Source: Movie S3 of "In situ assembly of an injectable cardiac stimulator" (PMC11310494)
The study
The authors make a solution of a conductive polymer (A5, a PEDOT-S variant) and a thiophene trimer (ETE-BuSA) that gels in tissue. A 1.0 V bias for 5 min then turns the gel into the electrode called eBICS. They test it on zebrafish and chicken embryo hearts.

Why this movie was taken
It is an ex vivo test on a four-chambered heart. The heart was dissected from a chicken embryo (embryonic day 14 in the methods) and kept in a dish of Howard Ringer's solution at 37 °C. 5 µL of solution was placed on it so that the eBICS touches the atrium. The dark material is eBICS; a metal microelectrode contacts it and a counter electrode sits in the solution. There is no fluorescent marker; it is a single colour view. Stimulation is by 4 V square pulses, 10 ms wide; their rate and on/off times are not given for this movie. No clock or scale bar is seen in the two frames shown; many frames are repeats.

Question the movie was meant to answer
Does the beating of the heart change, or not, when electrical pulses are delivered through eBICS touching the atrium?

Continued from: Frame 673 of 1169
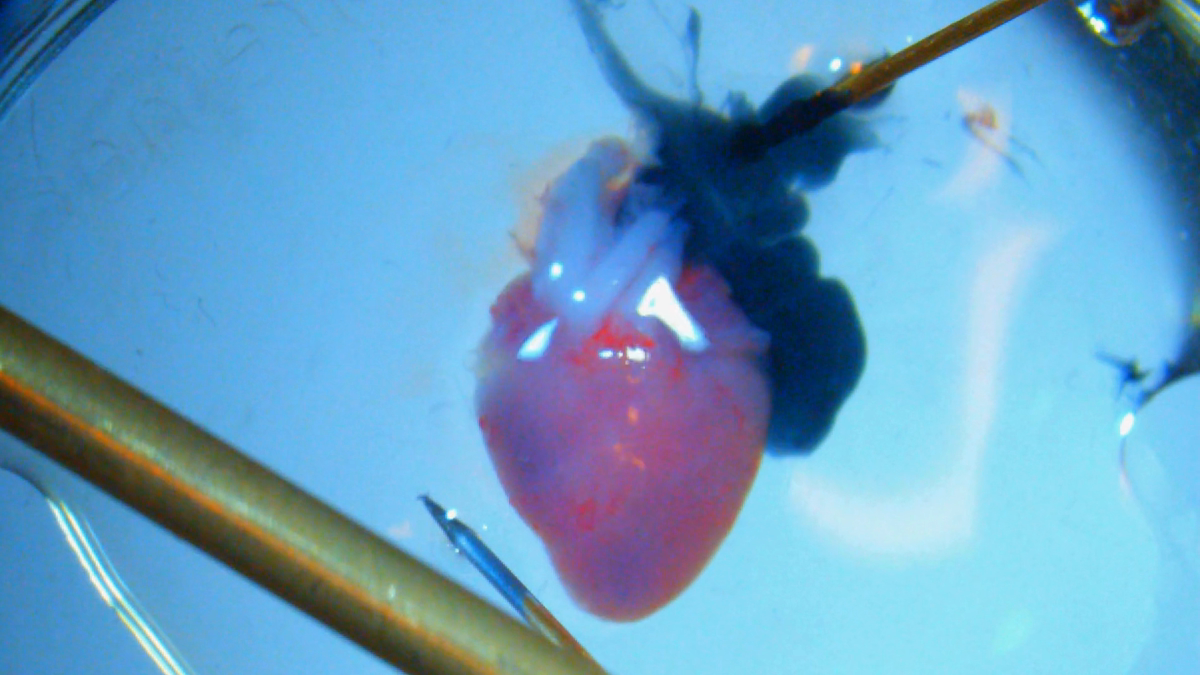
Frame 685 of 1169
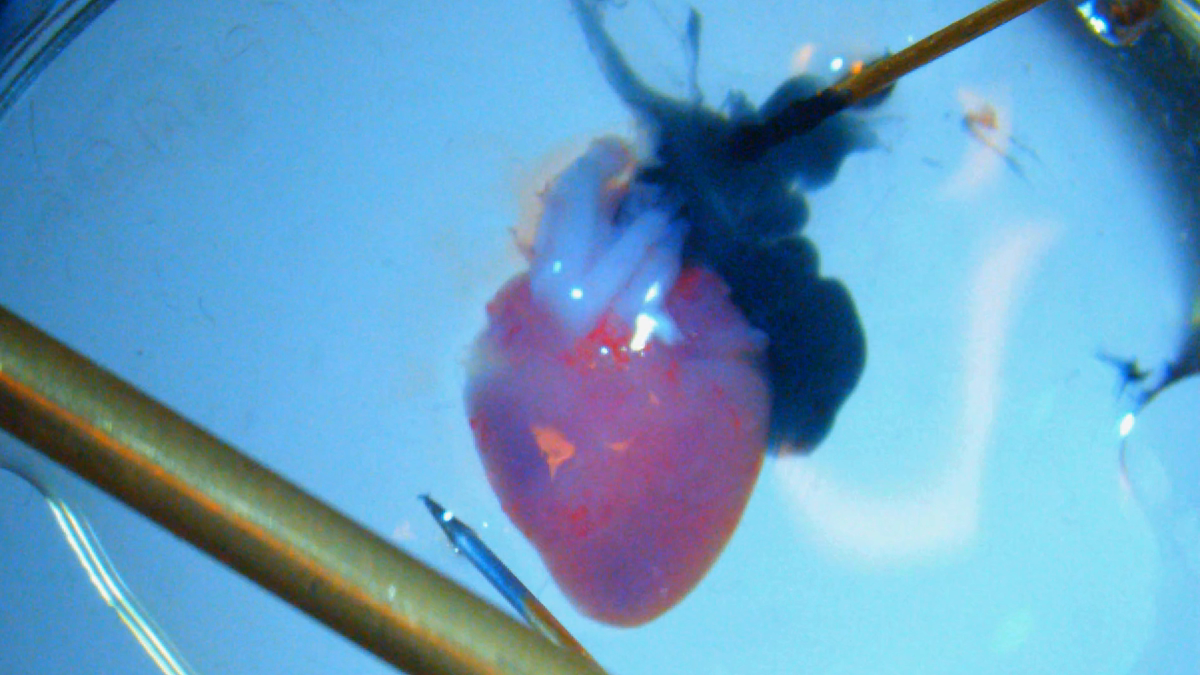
The ventricles relax from the beat caught at frame 673, with the stimulation marker still absent, and they do so slowly. By 677 the flank opposite the eBICS has moved only about half way out and the gel-side margin has not begun to recover. Frames 677 to 681 are the same image; by 685 both sides and the apex have recovered most of their travel, and the dark cavity area in the flank has deepened again.

After the spontaneous beats before stimulation, the same flank had recovered more than four fifths within one refresh of the picture. The slower return here may reflect a stronger contraction with more calcium to clear, or a calcium load left by the preceding rapid beats. The moment of peak contraction falls between images, so part of the difference could be timing.

The near-complete return to diastolic form shows that ventricular muscle still relaxes after the marker disappears. No second beat is visible over these 12 frames, but that is as short as the shortest interval seen so far, so it cannot show slowing.

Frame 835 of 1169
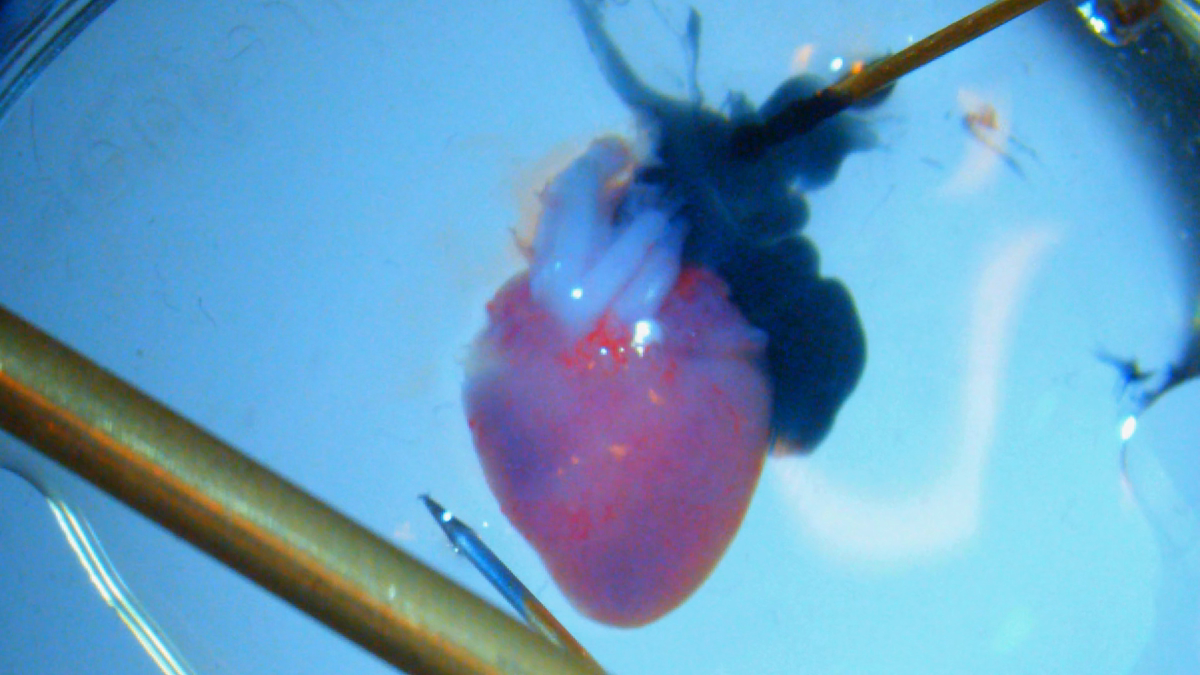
The heart stops beating for this whole interval now that stimulation is off. From frame 695 to 835 every image shows the ventricles in diastolic form, the atrial appendages still and the bolt marker absent, so no beat of the size seen before is hidden here. The fast rhythm has ended with the marker, which strengthens the case for pacing.

The surface glints on the base shrink until about 750 and then stay nearly constant, as a fluid film would when contractions no longer disturb it.

The atria are as quiet as the ventricles, so the pause is not one of atrial beats blocked at the atrioventricular junction. Pacemaker cells are probably drifting slowly towards threshold. Overdrive suppression after the rapid beats could lengthen the pause, because extra sodium entry drives the sodium pump harder and its outward current slows the drift. A pause of 170 frames also occurred before stimulation, however, so suppression is not needed to explain this one. A fresh contraction would show that spontaneous activity persists.

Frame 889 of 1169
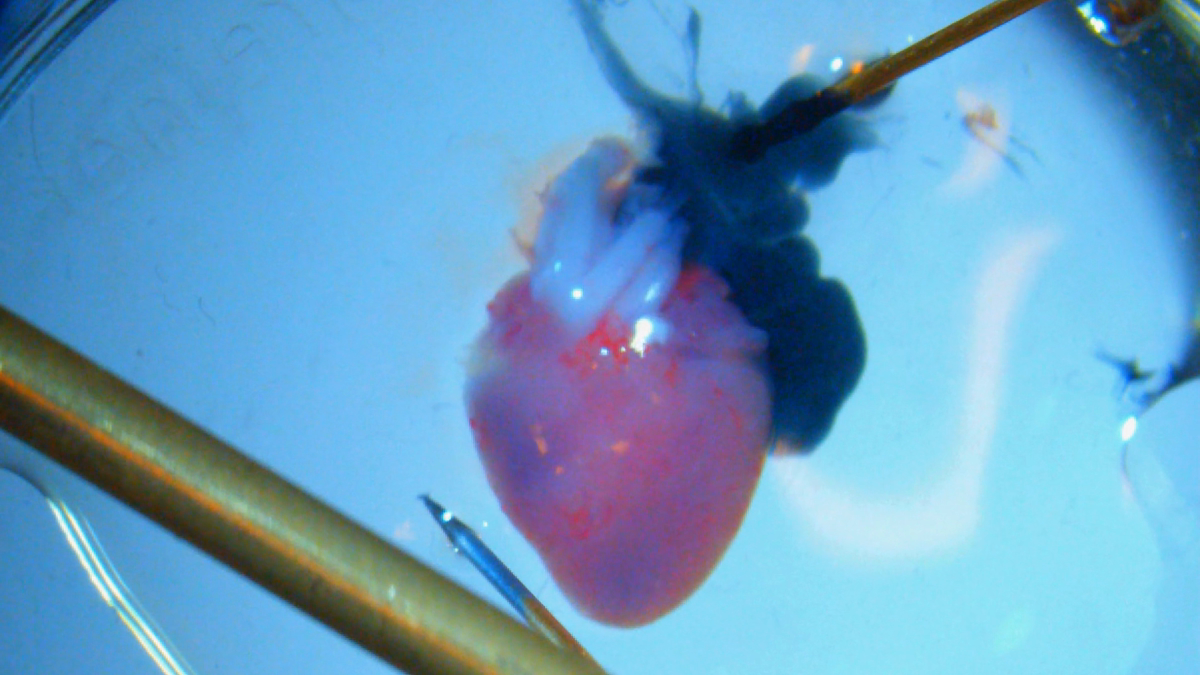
The atria contract near the end of this interval, with the bolt marker absent, while the ventricles are still in diastole. From frame 835 to about 869 nothing moves. At 875 the atrial appendage opposite the eBICS draws in and the base and arterial roots shift, whereas the apex and lower ventricular margins stay put. The change persists at 881 and 887, and the glints altered at 889 belong to it. By then the upper flank is also very slightly inward, which may be fluid drawn along by the atria or the first sign of ventricular shortening.

This is the same atrial movement that came before each beat in the unstimulated period before the marker. Pacemaker cells have therefore reached threshold again without pulses, and the impulse is presumably travelling through the atria and being delayed at the atrioventricular junction. About 200 frames separate it from the last ventricular beat at 671, and no other beat occurred in between, so the fast rhythm did not outlast stimulation.

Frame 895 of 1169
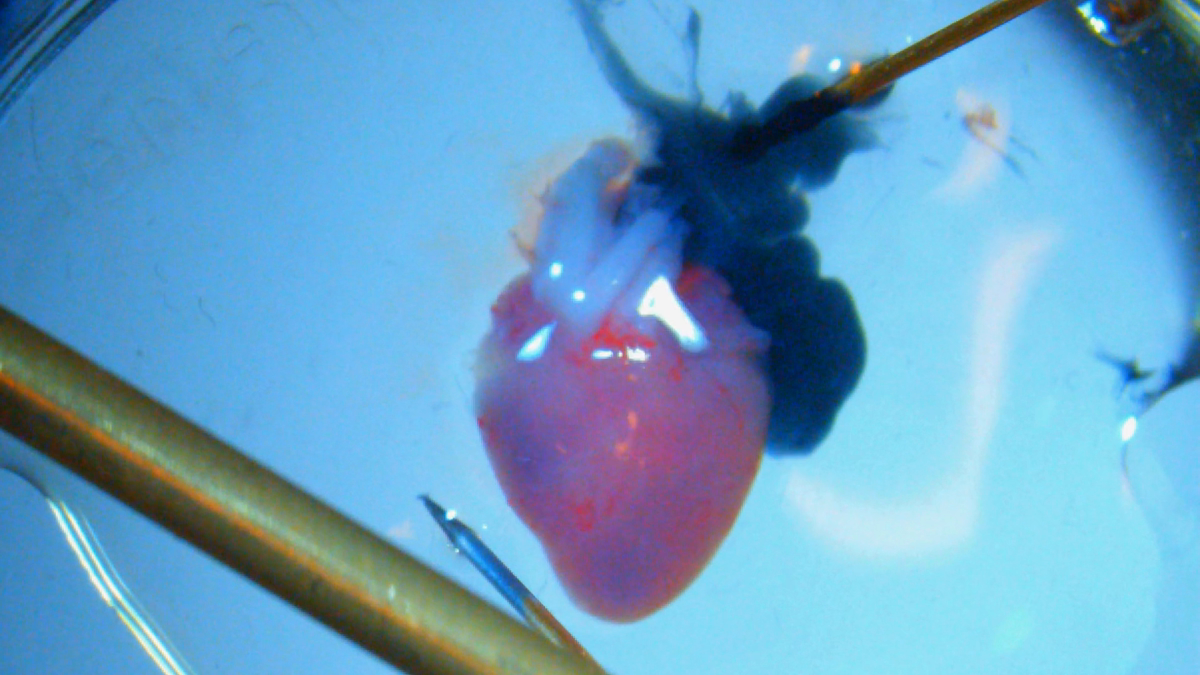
The ventricles contract with the stimulation marker absent, about 20 frames after the atria drew in at 875. By 895 both lower flanks have moved inward, the lower ventricle is about 12% narrower, the cavity area in the flank opposite the eBICS has paled and the apex has lifted. A red patch fixed in the lower wall shifts toward the base and midline while the gel stays put, so the muscle itself has shortened.

The order and lag match the beats before stimulation, so this is probably a spontaneous beat started in the atria and conducted through a slow atrioventricular junction. Pulses are not needed for it, and atrioventricular conduction has survived them.

It is the first beat since 671, about 224 frames earlier. It is also stronger than the spontaneous beats before stimulation, which narrowed the ventricle by about 7%. Calcium stored in the sarcoplasmic reticulum during the rapid beats, or simply during the long pause, could add force; since the 170-frame pause before stimulation gave no such increase, the first is somewhat more likely.

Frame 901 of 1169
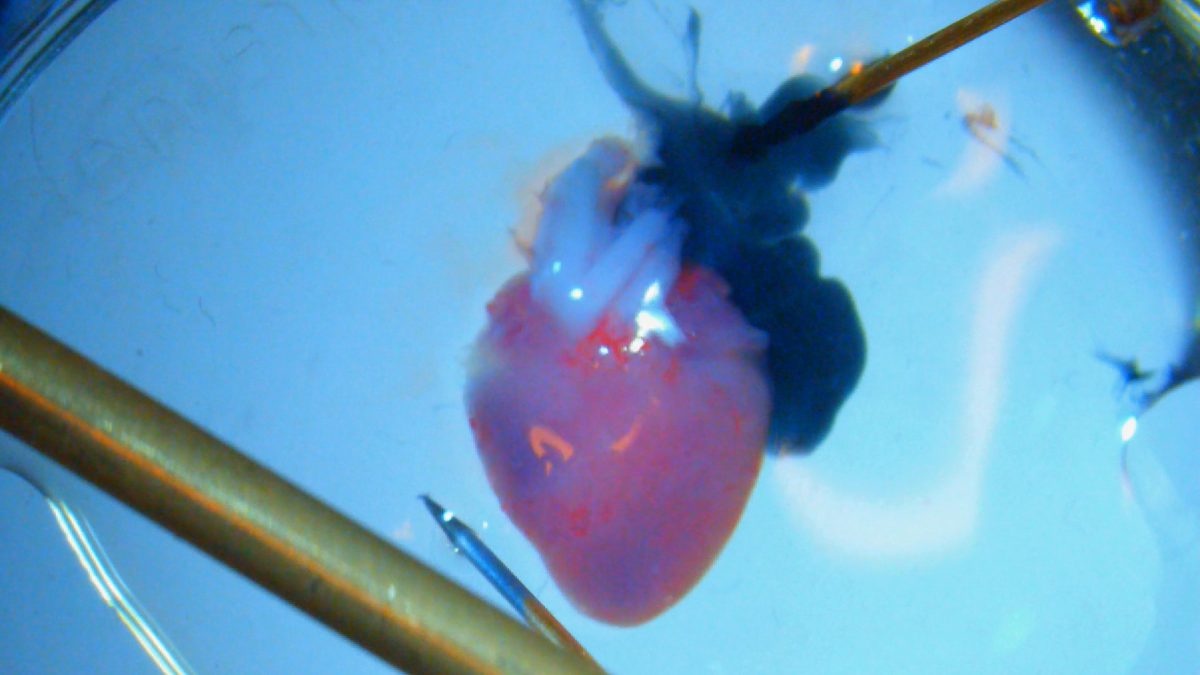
The ventricles relax from the spontaneous beat caught at frame 895, with the stimulation marker still absent. By 899 the flank opposite the eBICS has recovered about four fifths of its movement, its dark cavity area has deepened, and the apex sits lower. The red patch in the lower wall moves back toward the apex while the gel stays put, so the muscle itself is lengthening. The gel-side margin is again slower, about half recovered. Frames 899 to 901 are the same image.

This beat returns much faster than the one at 671, and about as fast as those before stimulation, even though it was a strong one. Calcium removal and cross-bridge detachment therefore show no lasting slowing after the pulses, within the limit of one image every six frames or so. The unequal return of the two sides, seen before, during and after stimulation, looks like a property of this heart or of its attachment to the gel rather than an effect of the pulses.

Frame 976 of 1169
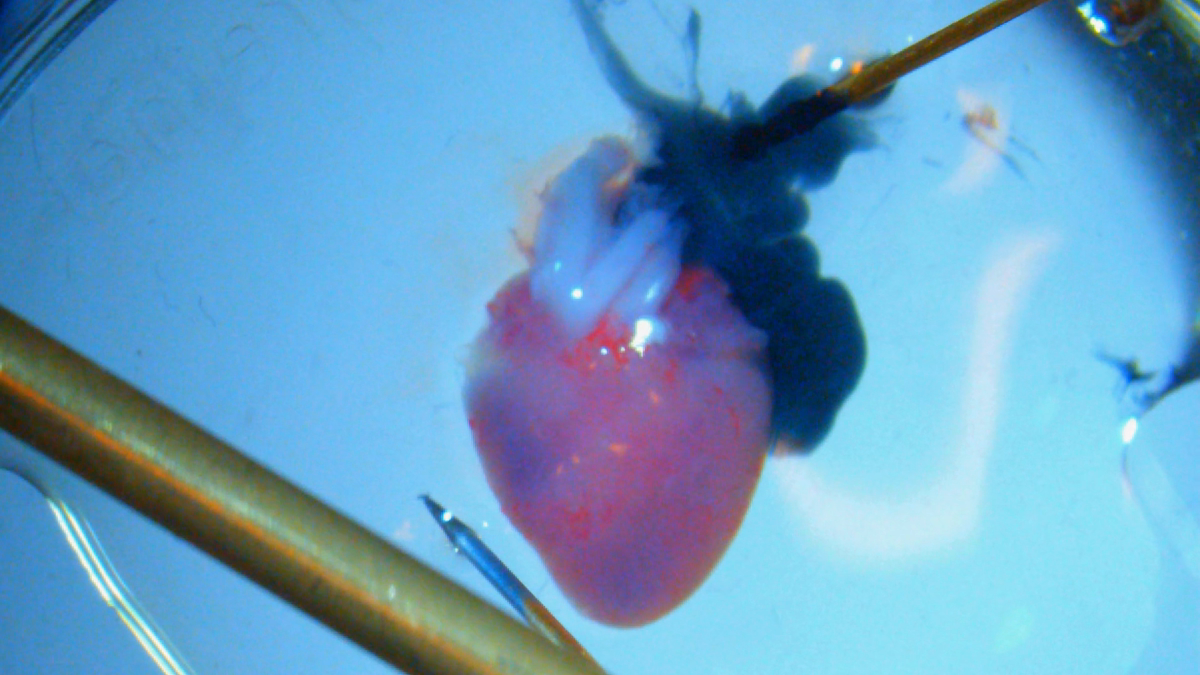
The ventricles complete their relaxation by about frame 911 and rest in a long diastole, with the stimulation marker still absent; at the end of the interval the atria contract. Until 965 the wall, apex and atria hold still, so the myocytes are probably at resting potential with low cytosolic calcium. Surface glints left by the 895 beat shrink over the first 30 frames or so.

At 971 the atrial appendage opposite the eBICS and the base move slightly inward, with a very small shift of the flank but none of the apex. This matches the atrial movement seen ahead of earlier beats, although it is weaker than at 875. It comes about 96 frames after that previous atrial contraction.

The spacing is close to the shortest one before stimulation, and far from the 12 to 24 frames under the marker. No atrial movement occurs in between, so the slow rate again appears to be set by the pacemaker rather than by failed atrioventricular conduction.

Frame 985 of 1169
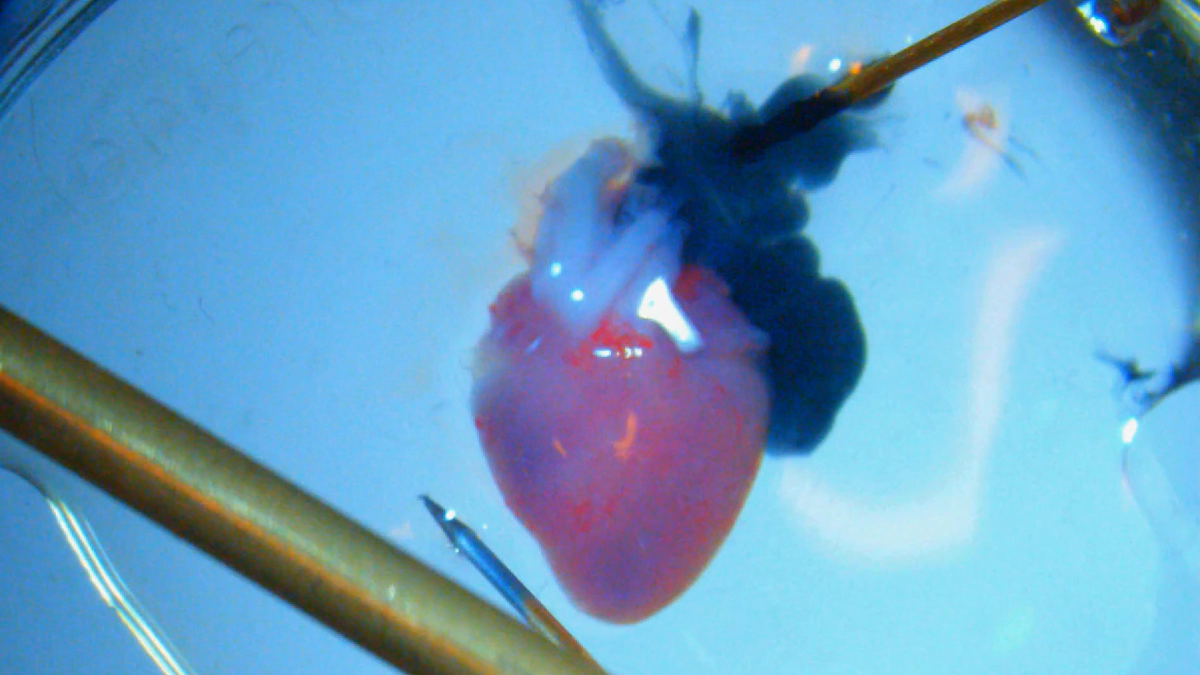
The ventricles contract again, about 14 frames after the atria moved at 971, with the stimulation marker still absent. The wall is close to its resting form through frame 983. By 985 both lower flanks have moved inward, the lower ventricle is about 10% narrower and the apex has lifted, while the red patch in the lower wall shifts toward the base and midline. The gel does not move, so the myocardium is shortening rather than the heart drifting.

Atria first and ventricles after a delay is the order of every spontaneous beat before and after the marker. Calcium is presumably rising in the myocytes and engaging cross-bridges, but whether this image shows the rise or the peak of contraction cannot be told, because the picture changes only every few frames.

The beat comes about 90 frames after that at 895, near the shortest spacing before stimulation and far from the 12 to 24 frames under the marker. This strengthens the link between fast beating and pulses. The contraction is smaller than at 895 but larger than those before stimulation, as if extra stored calcium were running down, though two beats cannot establish that.

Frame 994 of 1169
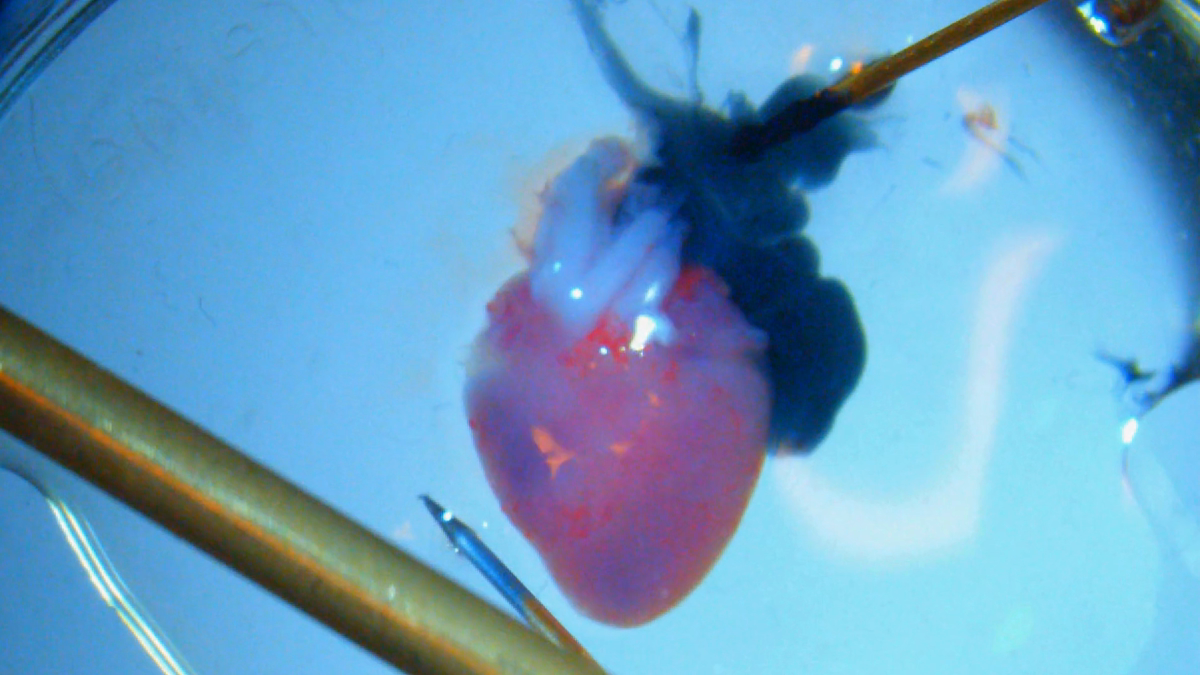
The ventricles relax from the spontaneous beat caught at frame 985, with the stimulation marker still absent. At the next refresh of the picture, about 988, the flank opposite the eBICS has regained about nine tenths of its movement, its dark cavity area has deepened and the apex sits lower. The red patch in the lower wall moves back while the gel stays put, so the muscle itself is lengthening, presumably as cytosolic calcium falls and cross-bridges detach. The gel-side margin again lags, at about two thirds. From 988 to 994 nothing visibly changes because the same image is repeated.

Only one image shows this beat contracted and the next shows it almost relaxed, so its true peak and the speed of relaxation cannot be measured. The return is as fast as before stimulation, so the muscle still completes a brief, reversible beat without pulses.

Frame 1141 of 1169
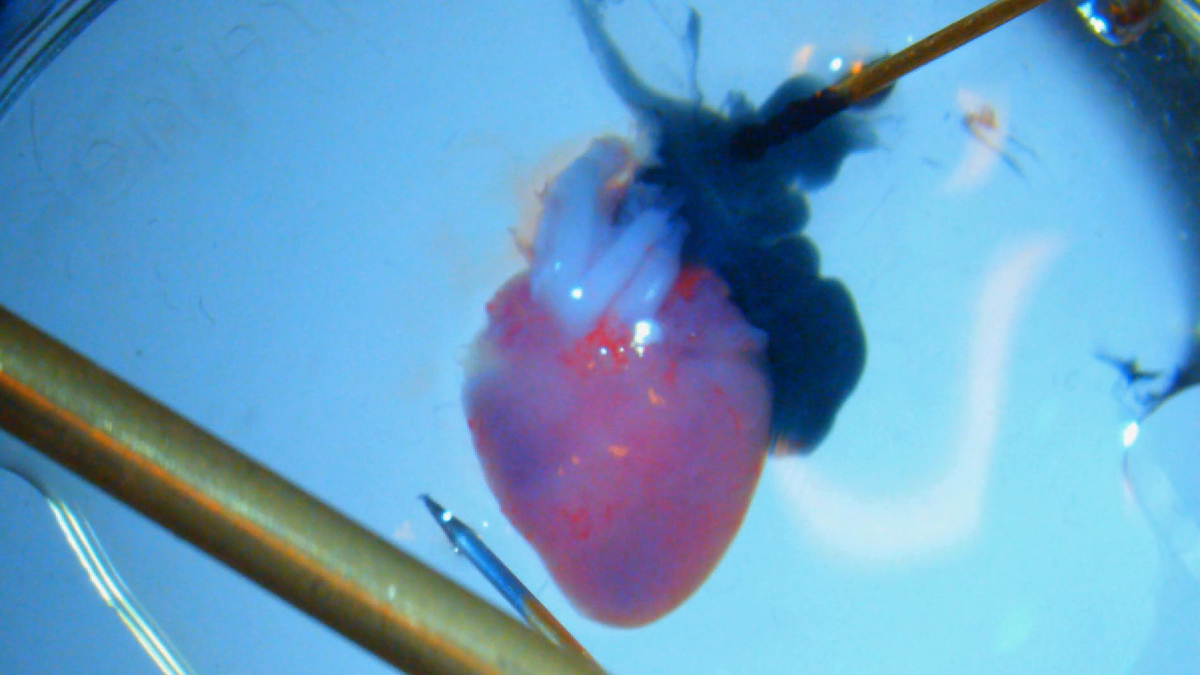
The heart completes its relaxation soon after frame 994 and then stays in diastole through 1141, with the stimulation marker still absent. Neither the ventricular margins nor the atrial appendage opposite the eBICS moves in any image after that, so no beat like the earlier ones is hidden here. The myocytes are probably at resting potential.

The pause is now about 155 frames from the 985 beat. Earlier spontaneous intervals were about 84, 170 and 90 frames, and one pause after the marker lasted about 224, so this one lies within their range: spontaneous beating is sparse and irregular, not a fixed slow rhythm.

The silence of the atria argues against intermittent atrioventricular block, in which atrial beats would continue. Unsteady pacemaker firing, or block between the pacemaker and the atrial muscle, would fit better. Declining unperfused tissue is a plausible background cause, since unperfused chick hearts of this day beat more slowly than perfused ones (PMC11427115). The long pause keeps the contrast with the fast beating under stimulation.

